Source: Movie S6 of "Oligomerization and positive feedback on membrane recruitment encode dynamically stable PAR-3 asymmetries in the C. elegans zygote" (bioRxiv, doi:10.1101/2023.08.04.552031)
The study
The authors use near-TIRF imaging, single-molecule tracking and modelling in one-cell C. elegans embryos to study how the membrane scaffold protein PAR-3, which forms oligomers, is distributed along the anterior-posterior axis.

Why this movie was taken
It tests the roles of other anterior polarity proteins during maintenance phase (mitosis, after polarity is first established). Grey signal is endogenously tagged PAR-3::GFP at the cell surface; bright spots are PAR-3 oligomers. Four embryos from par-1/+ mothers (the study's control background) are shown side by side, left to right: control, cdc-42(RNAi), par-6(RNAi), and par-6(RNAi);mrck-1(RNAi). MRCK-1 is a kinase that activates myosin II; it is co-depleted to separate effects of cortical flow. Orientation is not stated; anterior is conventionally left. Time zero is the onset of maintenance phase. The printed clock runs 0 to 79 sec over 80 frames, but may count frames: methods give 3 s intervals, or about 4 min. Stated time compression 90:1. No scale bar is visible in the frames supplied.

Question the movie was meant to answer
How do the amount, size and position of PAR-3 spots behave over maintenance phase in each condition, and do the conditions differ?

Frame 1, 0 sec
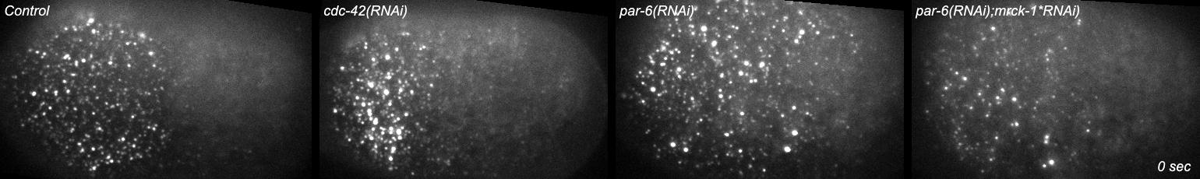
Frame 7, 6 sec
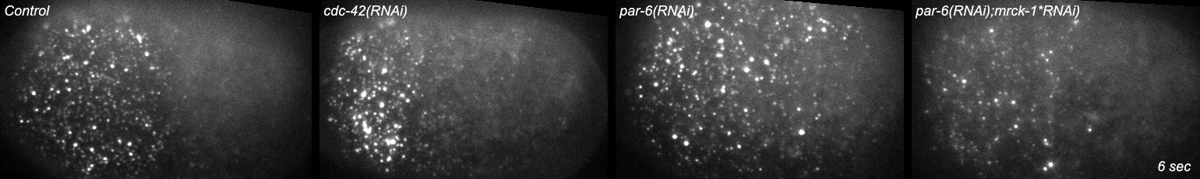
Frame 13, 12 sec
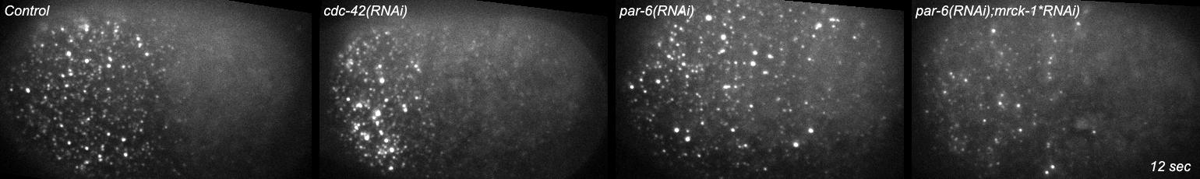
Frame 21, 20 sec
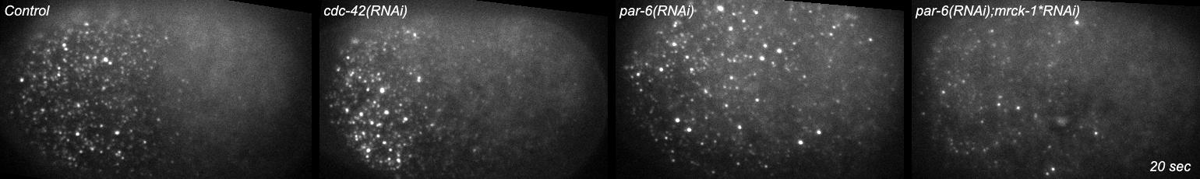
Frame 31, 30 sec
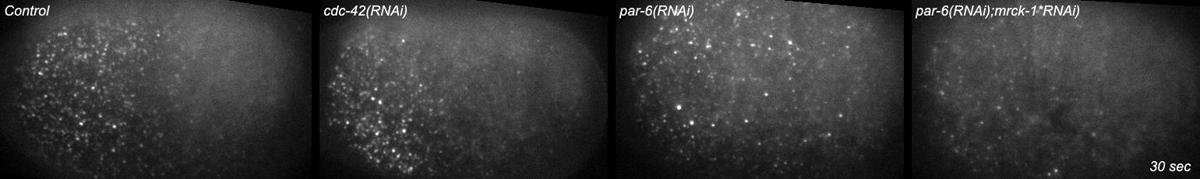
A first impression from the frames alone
The PAR-3 boundary stays put while its oligomers drift first toward and then away from the anterior. Control oligomers drift weakly anteriorly until about frame 41, then creep toward mid-cell, yet the domain edge remains near mid-cell. A boundary that was only transported should follow its particles. This points to loss at the edge and assembly behind it, so a moving material has a stationary pattern. Both the drift reversal and the fixed edge come from the frames; the local balance of gain and loss is inferred.

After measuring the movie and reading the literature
PAR-3 edge moves with its drifting spots
In the one control worm embryo examined, PAR-3 spots drift forward and then backward, but the edge of the PAR-3 domain retreats and returns with them, so it is not a fixed edge on a moving material.

The question was whether the anterior PAR-3 domain keeps a fixed edge while its oligomers drift one way and then the other. If so, loss and assembly would have to hold a pattern on a moving cortex. That gain and loss was not mapped, because most spots link for only one or two frames, and no cortical marker is present.

The reversal is real in this one embryo. Spots move anteriorly at about 0.25-0.5 px per frame until frame 39-41, then posteriorly at about 0.3-0.6. Single oligomers turn round. The tracker recovers a known shift, and the posterior rim does not reverse.

The fixed edge is not real. The edge goes from 163 to 135 to 152 px, with bootstrap intervals that exclude a fixed position. In the second half it returns 17 px against 13 carried by the spots. In the first half it retreats 28 px against 14. Dimming alone, simulated on the first frames, moves the counted edge by 11 px, which covers most of the excess. It does not cover the retreat of the brightest-spot edge, and one band of the embryo barely returns, so some local loss is possible.

Only two other distinct control embryos could be tested. In S1 par-1/+ the edge advances 23 px with transport of 27 and then both stop. Thus direction and timing agree in two of two par-1/+ embryos, and size agrees in three of four half-intervals before allowing for dimming. The S7 control and the S1 par-1/par-1 embryo are the same animal. It goes against simple transport: its edge advances 20 px while spots hardly move, then holds within 5 px while they drift 13 px anteriorly. Its edge is oblique and the cortex slides sideways; allowing for this removes most of the mismatch in S7, but the longer S1 version still fits poorly early.

The source paper's Fig 7A shows the S6 embryo's kymograph with both leanings and the moving edge; its legend credits cortical flow for such streaks. Figs 2, 8, S1 and S5 add no boundary measurement. Rapid PAR-3 exchange is the paper's own finding. Advection of PAR proteins and repositioning of the boundary in mitosis are known.

Conclusion: a drift reversal already visible in a published kymograph, with an edge that moves too. The claim that a stationary edge reveals turnover fails here. Low interest.

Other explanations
1. Fixed edge held by loss at the edge and assembly behind it (first reader). For: rapid PAR-3 exchange is reported (half-time 8.5 s); in the par-1/par-1 embryo the edge holds within 5 px while spots drift 13 px anteriorly in the second half. Against: in S6 the edge is not fixed; fraction of bright spots lasting 8 frames is 0.16 (n=87) near the edge, 0.16 (n=96) next to it and 0.20 (n=209) inside, so no excess loss is detected, though linking limits this. About 0.07 for S6.
2. Transport plus extra local loss early in S6. For: excess -14 [-25,-4] px, and the brightest-spot edge also retreats more than transport. Against: dimming alone gives about -11 px of the count edge; absent from S1 par-1/+. About 0.2.
3. Stage or whole-embryo translation along the axis. Against: rim does not reverse. About 0.03.
4. Rolling about the long axis. Real contributor: vy persistent in S6, strong in the par-1/par-1 embryo; changes the S6 prediction by only 3-4 px.
5. Threshold or dimming alone. Explains part of the retreat but not the return, because the simulated edge stays at 152 as dimming continues.

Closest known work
Nearest opened: source preprint 10.1101/2023.08.04.552031 (PMC11383301), same embryo, kymograph shows the reversal and edge motion; only the edge-against-spot numbers are added here. PMC10238861, opened in passages: PAR proteins are advected by flow, maintenance treated as flow-independent; no maintenance edge tracking in passages read. PMC3785961 (review), opened in passages: boundary at mid-cell, can be repositioned during mitosis; posterior flow returns aPARs in par-2 mutants. PMC3080402, opened in passages: control PAR-6 domain called stable; cites Schenk 2010 for flow-driven boundary correction (not opened). PMC4269833 and PMC6803361, abstracts only: chiral and rotational cortical flow, like the sideways motion here. Goehring 2011 cited in the supplement, not found to open.

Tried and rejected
Stage drift (rim, registration), duplicated frames, thresholds (fixed, stricter, brightest-N, intensity-weighted), tracking bias (injected shift, shuffled frames), dimming-only simulation. Earlier I counted S7 control and S1 par-1/par-1 as two embryos; image matching shows one (correlation 0.93 and 0.91 at a constant 182-frame offset), whereas S6 control and S1 par-1/+ do not match (0.15). cdc-42 edge fits jump by tens of px between bins and were not used. In S1 par-1/+ the posterior rim moves anteriorly by up to 27 px, opposite to the spots, so translation does not explain its match but the view does change. Birth/death map not attempted: most links last 1-2 frames. Searches found no paper measuring PAR-3 edge against oligomer drift in maintenance, which is not proof of absence.

